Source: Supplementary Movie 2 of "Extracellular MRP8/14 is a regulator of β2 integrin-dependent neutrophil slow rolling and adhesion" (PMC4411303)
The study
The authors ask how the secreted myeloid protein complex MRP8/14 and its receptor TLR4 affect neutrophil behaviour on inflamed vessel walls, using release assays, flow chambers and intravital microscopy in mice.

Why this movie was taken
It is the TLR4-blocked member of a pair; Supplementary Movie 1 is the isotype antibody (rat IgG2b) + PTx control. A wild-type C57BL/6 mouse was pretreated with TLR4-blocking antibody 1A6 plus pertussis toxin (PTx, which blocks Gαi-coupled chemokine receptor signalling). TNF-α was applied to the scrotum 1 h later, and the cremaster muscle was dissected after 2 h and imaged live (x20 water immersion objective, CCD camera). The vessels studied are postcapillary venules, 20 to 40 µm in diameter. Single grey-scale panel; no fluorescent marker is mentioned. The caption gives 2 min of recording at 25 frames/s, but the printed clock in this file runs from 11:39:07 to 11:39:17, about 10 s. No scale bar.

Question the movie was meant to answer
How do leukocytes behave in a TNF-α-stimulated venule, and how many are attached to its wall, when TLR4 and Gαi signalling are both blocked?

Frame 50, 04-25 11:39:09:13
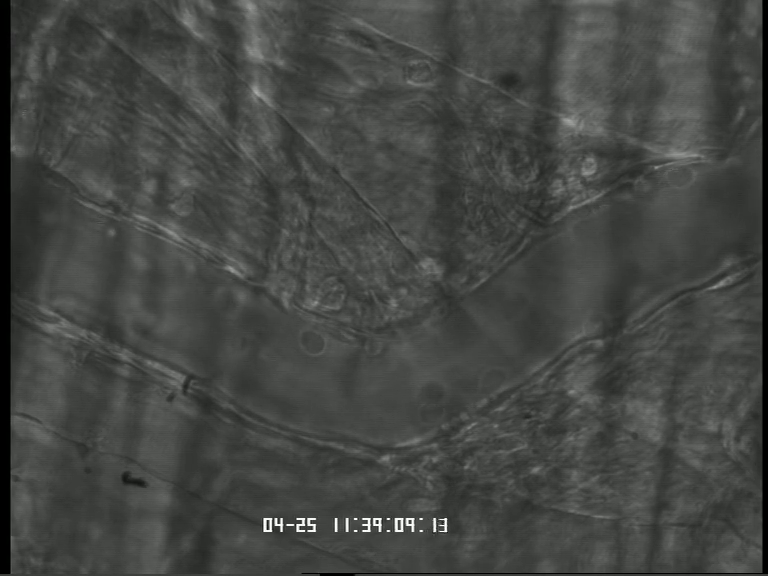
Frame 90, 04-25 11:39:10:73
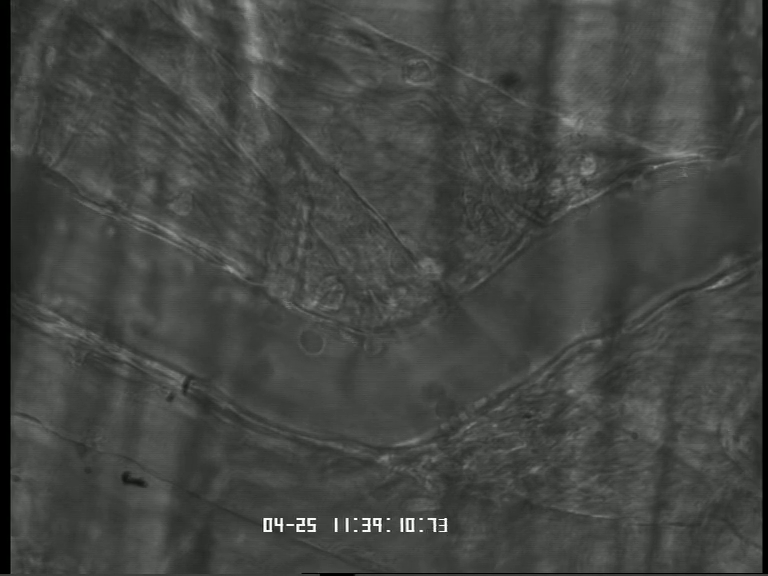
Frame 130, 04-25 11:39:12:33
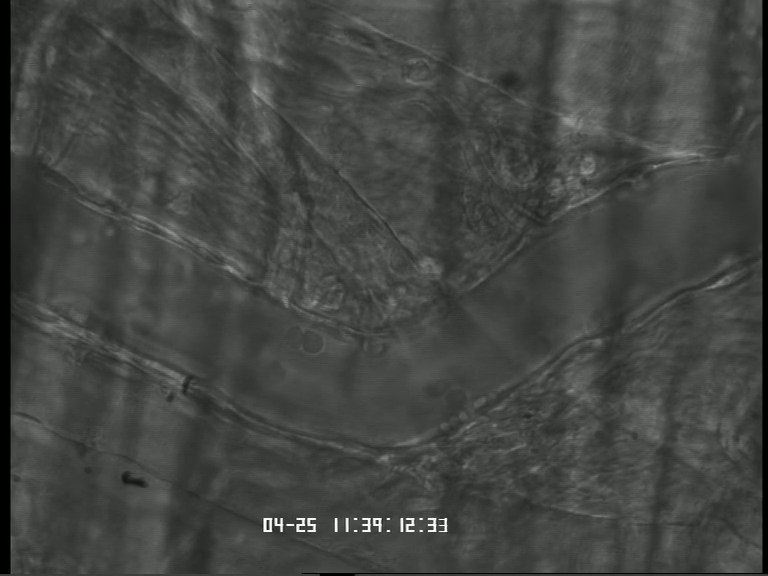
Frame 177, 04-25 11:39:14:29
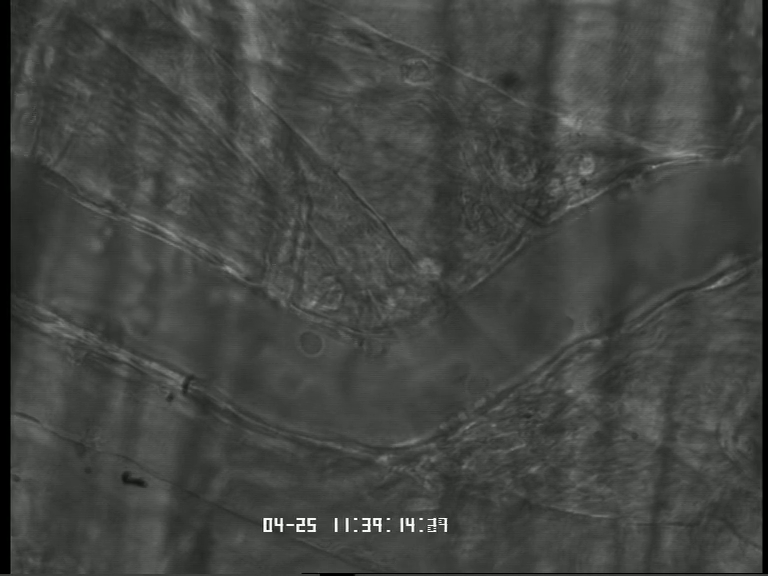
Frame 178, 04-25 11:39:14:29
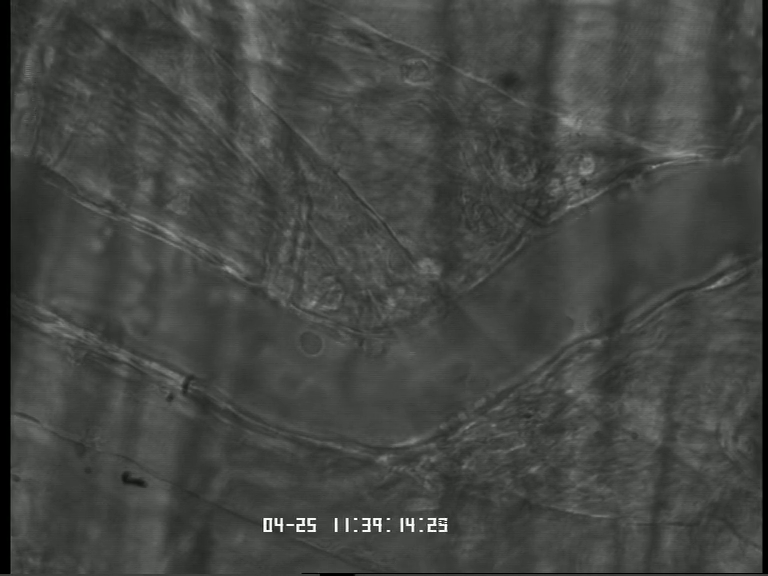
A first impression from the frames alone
A rolling leukocyte stops against an arrested one, then leaves. Seen: a round cell comes to lie against the long-held cell by frame 106. It stays through about frame 130, fades near 135 and is gone by 142, while the long-held cell does not move. Earlier tracking gave about 7 to 8 µm/s before the stop, assuming a 7.5 µm cell. Known: neutrophils can bind each other through L-selectin and PSGL-1, and adherent cells disturb local flow. Inference: this may be brief cell-cell bonding, physical obstruction or a sticky patch of endothelium. A stop of just over 1 s without consolidation would fit braking that works while full arrest fails, but one event cannot link that to TLR4 blockade.

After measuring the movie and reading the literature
Rolling white cell pauses against a stuck one
In an inflamed mouse venule, one slowly rolling white blood cell ran head-on into a cell stuck to the wall, nearly stopped for about one second and then moved on, but two of seven other cells followed in the paper's two movies also had near-still spells, so contact is only a likely cause.

This is one event in one venule, and the movies cannot test its mechanism or any role for TLR4.

Leukocytes in inflamed venules roll on selectins, slow through integrins and sometimes arrest. Here, with TLR4 and Gαi signalling blocked, one round leukocyte stays stuck near the inner bend throughout. A second cell rolls along the inner wall at about 12 µm/s (scale from the paper's still of this venule) and meets its upstream face at about frames 100-104. The held cell lies within 2 px of the approach line, so the encounter is head-on. For about one second the roller creeps at 1 µm/s or less while the held cell barely moves. The outlines share one sharp seam, so the cells very probably touch.

The roller's contrast collapses at frames 126-130; the slower fade the first reader saw is mostly compression residue. A streak passes the held cell's lumen side at frames 134-136, and by frames 138-140 a cell sits about 26 µm downstream and rolls on. I infer, at about 75%, that it is the same cell, recaptured by the wall.

Why did it stop? Flow presses an arriving cell onto a fixed one, so obstruction is enough and is my first choice, at about 55%. The comparison is mixed. In two other contacts, one in each movie, the moving cell did not stop, but those were off-axis by 12 and 21 px, roughly half to one cell diameter. That agrees with obstruction, though two cases prove little. Against it, two of seven other reliably tracked cells showed spells as still as the docked one. One, in this same movie, was nearly immobile for over two seconds, at first with no tracked neighbour touching it, and later rolled away. So an ordinary pause that happened beside another cell remains possible, and the first reader's own refutation test is partly met. Cell-cell bonding is possible and unmeasured.

The passages I read, Figs 5 and 6 and Supplementary Fig. 5 report mean velocities and adherent-cell counts, not such encounters. The nearest paper I opened, PMC5437312, describes neutrophils tethering to and rolling on other neutrophils through L-selectin and PSGL-1, and reversible rolling clusters in TNF-treated mouse cremaster venules. What is left as new is a single head-on halt behind an arrested cell with probable recapture. I judge it a clear, minor example of a known kind of behaviour. Many venules, labelled cells and L-selectin or PSGL-1 blockade would be needed to learn whether arrested leukocytes change the pauses and paths of later rollers.

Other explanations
1. Ordinary pause or sticky wall patch beside another cell, about 22%. For: dubU is nearly immobile from f1 (431,390) to f61 (432,390), the first frames with its nearest tracked neighbour 30-24 px away, then rolls off; w2 also pauses (w2's neighbours not checked). Against: this stop coincides with head-on contact; 5 of 7 cells had no such spell.
2. L-selectin/PSGL-1 or other cell-cell bond as main brake, about 18%. For: known chemistry, abutting cells. Against: flow presses a cell onto an upstream face, so no bond is needed. dubU and dubL stay 20-24 px apart for over 140 frames while moving, compatible with bonding or chance. Untested.
3. Different depths, contact only apparent, about 4%. Against: both rims sharp, shared seam.
4. Codec artefact, about 1% for the event; it blurs departure timing by several frames.
5. A specific TLR4-blockade effect: untested, one event.

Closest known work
NEAREST, opened at passages: PMC5437312. Neutrophils tether to and roll on rolling neutrophils through L-selectin-PSGL-1 in vitro and transfer to the surface; small reversible L-selectin-dependent clusters roll in TNF-treated mouse cremaster venules. Same: tissue, stimulus, transient contact. Differs: no roller halting head-on behind an arrested cell, no 1A6/PTx. Left as new: only this single example.
PMC3281875 (opened at passages): tumour cell-neutrophil pairs in a flow chamber pass approach, collision, transient aggregate, adhesion and detachment; cites capture on the downstream side. Differs: tumour cells, in vitro.
PMC10407253 (opened at passages): adherent neutrophils promote later adhesion, over minutes, in vitro.
PMC4928115 (abstract only): tether breakage gives microjumps.
PMC2193449 (secondary capture in vivo): opening failed, a lead only.

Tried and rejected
Measurements against my reading: near-still spells in 2 of 7 other cells; 2 of 2 other contacts without a stop (off-axis); a weak track w4 in the isotype movie also nearly still (not counted); the streak difference at f140 and the codec refresh are nearly as large as at f135.
Failed or unreliable: the first back-track of the docking cell locked onto the held cell; the kymograph ridge is poor before f40 and clips at the end; 'post' locked to a wall feature after about f164; in a check the U track was lost after about f131 and the L track missed its cell early and late, so their separations are replaced by a check. dubL after f190 excluded (wall feature). The seven cells were chosen for clear tracking, not at random. Searches on collisions and hydrodynamic recruitment found no paper on this exact event.

